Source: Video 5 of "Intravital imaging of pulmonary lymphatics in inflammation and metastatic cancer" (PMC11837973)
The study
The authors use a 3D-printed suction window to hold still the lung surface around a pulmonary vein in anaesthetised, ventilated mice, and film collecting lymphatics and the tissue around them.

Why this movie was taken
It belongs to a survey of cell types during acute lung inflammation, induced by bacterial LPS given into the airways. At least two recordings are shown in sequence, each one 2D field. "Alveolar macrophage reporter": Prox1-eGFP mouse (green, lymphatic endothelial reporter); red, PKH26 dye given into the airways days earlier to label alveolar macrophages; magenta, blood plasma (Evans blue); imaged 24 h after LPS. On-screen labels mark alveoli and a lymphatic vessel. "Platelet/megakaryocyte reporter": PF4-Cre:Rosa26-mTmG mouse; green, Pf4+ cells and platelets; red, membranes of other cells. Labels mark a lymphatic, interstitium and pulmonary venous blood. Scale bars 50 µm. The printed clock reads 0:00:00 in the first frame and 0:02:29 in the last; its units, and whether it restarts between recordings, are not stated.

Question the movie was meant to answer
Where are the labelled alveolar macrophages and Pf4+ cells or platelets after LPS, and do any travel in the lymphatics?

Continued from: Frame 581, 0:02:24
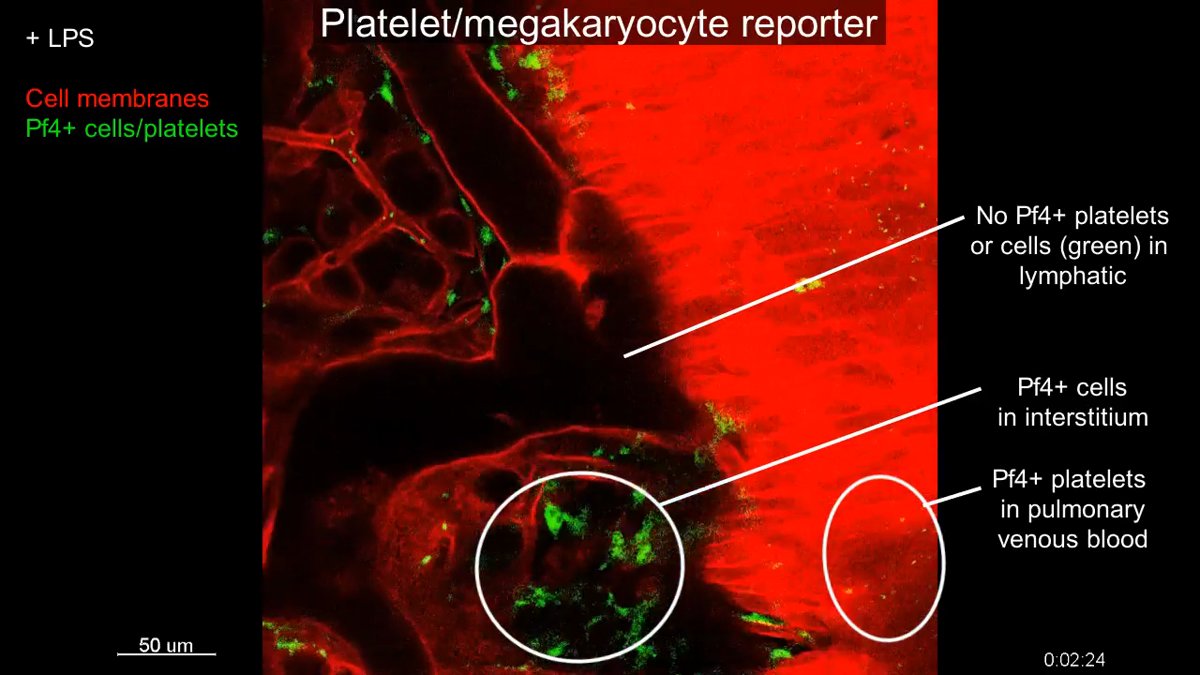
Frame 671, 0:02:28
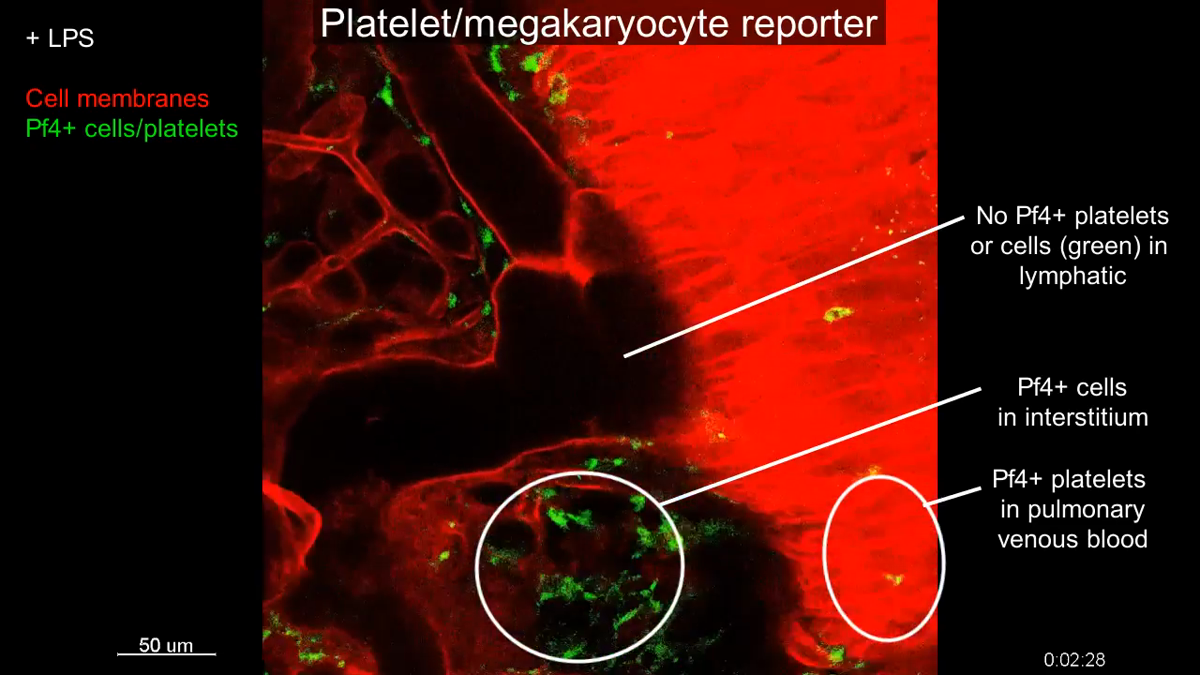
The lymphatic carries a probable leukocyte away from the valve by rocking and surging, and the visible traffic then stops. The rounded, tdTomato-bearing, Pf4-negative cell with a dim centre, probably its nucleus, can be followed in almost every image. It starts just beyond the leaflets, jumps nearly 50 µm in 0.2 s, steps back about 17 µm, and then rocks by some 20 µm for more than a second with no net progress. After 0:02:25 it moves on by roughly 85 µm in 1.2 s and fades from the plane in the wide channel. The earlier cells near the far wall have already gone downstream. Because this is one continuous track, the backward steps belong to the cell itself; lymph sloshing with the breathing lung would explain them, with tissue movement contributing.

The leaflets keep alternating between a flat, joined form and an open funnel, so the valve seems to cycle while nothing visible is waiting upstream. A membrane fold at the far end of the wide channel swings into view on a similar rhythm; it could be vessel wall or the next valve.

One Pf4+ profile over the vein resolves as a ring about 15 µm long around a darker centre. It travels with the wall as blood-borne specks change, so it is probably a nucleated cell in the vein wall rather than a platelet clump. Again no Pf4+ signal enters the lymphatic.

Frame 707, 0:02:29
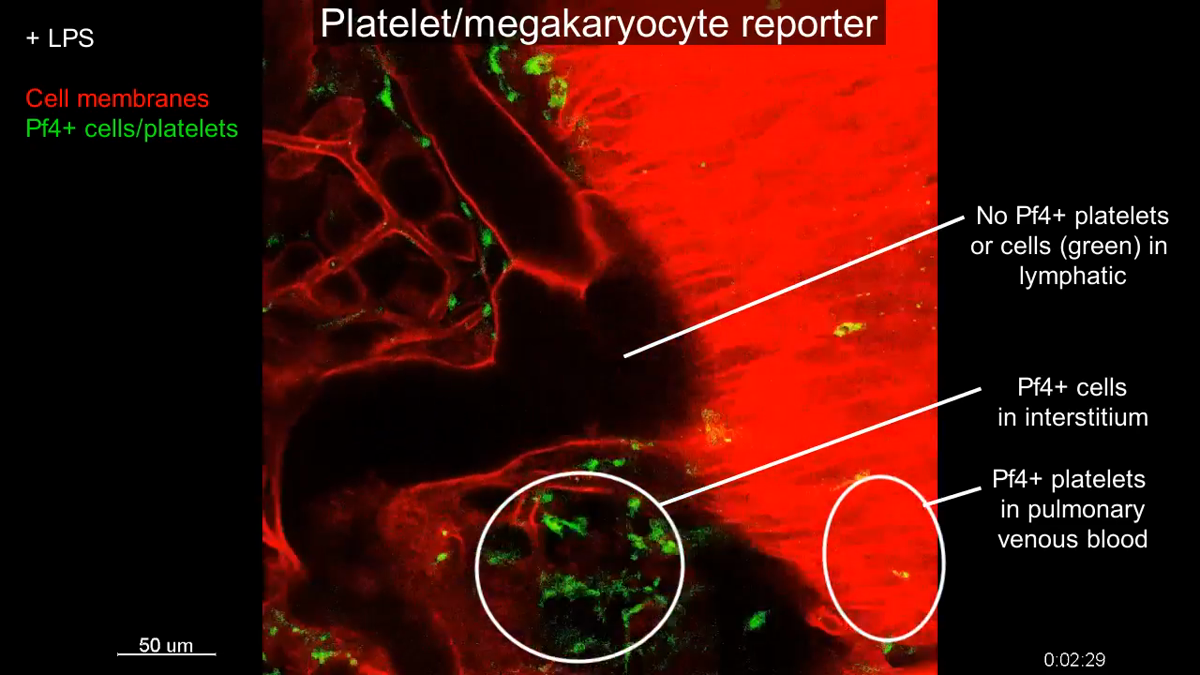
The valve keeps cycling although the lymphatic's visible cell traffic has stopped. No tdTomato-bearing cell is seen crossing it or newly entering the wide channel, only a faint trace of the last one far downstream. About every 0.55 s the leaflets pass from flat and joined at a bright seam to a funnel whose tips stand apart, bridged only by a dim, probably out-of-plane membrane, and the sequence ends on this open-looking form. So the pause in traffic does not mean a valve held shut; more likely no cell is arriving in this plane. Cell-free lymph would be invisible.

The vein wall swings on the same rhythm, and the ring-shaped Pf4+ cell rides with it, travelling up to about 45 µm and returning each time, which strengthens its assignment as a wall resident. About 1.8 swings per second matches this study's companion recording, where that rhythm is present with the ventilator on and gone with it off, so ventilation rather than heartbeat is the probable driver. The ragged corner patch fades and reappears as expected of fixed tissue crossing the plane.

The sampled lymphatic therefore carried probable leukocytes but no visible Pf4+ cells or platelets, which stayed in interstitium, vein wall and blood. That cannot exclude rare passage.

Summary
The LPS-inflamed lung drains fluid and cells from its interstitium through valved lymphatics, while other cells keep to their own compartments. In the first recording (0:00:00–0:00:20), PKH26-labelled alveolar macrophages keep the same alveolar neighbours. They fade together as the plane shifts deeper and reappear in place at 0:00:18, so they have moved out of focus rather than emigrated. The lymphatic repeatedly narrows to about half its width and recovers as the lung moves, through ventilation-driven squeezing, re-sectioning or both.

In a different mouse (0:02:12–0:02:29), large Pf4+ cells stay in the interstitium and vein wall, and platelet-sized specks change from moment to moment over the vein. From 0:02:12 the lymphatic carries tdTomato-bearing, Pf4-negative cells, probably leukocytes, past the valve into the wider channel. At least three cross, at about 0:02:14, 0:02:18 and 0:02:24, and a fourth is likely. Each is lost or caught at the leaflets while these form an open funnel, and appears beyond them within half a second. They then rock back and forth and advance in surges of roughly 50–100 µm/s, sometimes faster. Visible traffic ends by about 0:02:28, but the leaflets go on alternating between joined and parted about 1.8 times per second.

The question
The movie answers where the cells are fairly clearly, but answers whether they travel only partly. Labelled macrophages lie in or against alveoli (0:00:00, 0:00:18), large Pf4+ cells in interstitium and along the vein, and probable platelets in venous blood (0:02:12). None appears in a lymphatic lumen.

The Pf4 negative is stronger because other cells pass through that lymphatic while it is watched (0:02:12–0:02:27). The macrophage recording shows no passing cells, so it cannot demonstrate that its vessel was transporting cells. Short sampling, one plane, one mouse per reporter, incomplete or diluted PKH26 labelling and no untreated comparison leave rare, earlier or later transit open.

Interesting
Breathing seems to gate the valve: probable leukocytes wait above joined leaflets and cross when the tips part (0:02:14, 0:02:18, 0:02:24). The rhythm matches ventilator motion in a companion recording, where stopping the ventilator stills an uninflamed valve. I am fairly confident of the timing, less of true opening in three dimensions. Ventilation may shape flow without being needed for it, because another companion recording after LPS is labelled as flow not dependent on ventilation. Fast volumetric imaging with tracer beads through brief apnoea, with and without LPS, would test this.

The large, branched interstitial Pf4+ cells (0:02:12) may be macrophages, since Pf4-Cre marks some (PMC8037568), or lung megakaryocytes, which are mostly extravascular and of low ploidy (PMC11563682). The shape is clear but the identity uncertain; staining for CD41/CD42 against CD64, MerTK and Lyve1, with and without LPS, would resolve it.

A ring-shaped Pf4+ cell moves with the vein wall, and another patch sits where lymphatic and vein meet (0:02:22–0:02:29). They could be perivascular macrophages placed to sample both vessels. Residence is likely, that function speculative. Three-dimensional imaging with endothelial and macrophage markers would place them, and tracer uptake would test sampling.

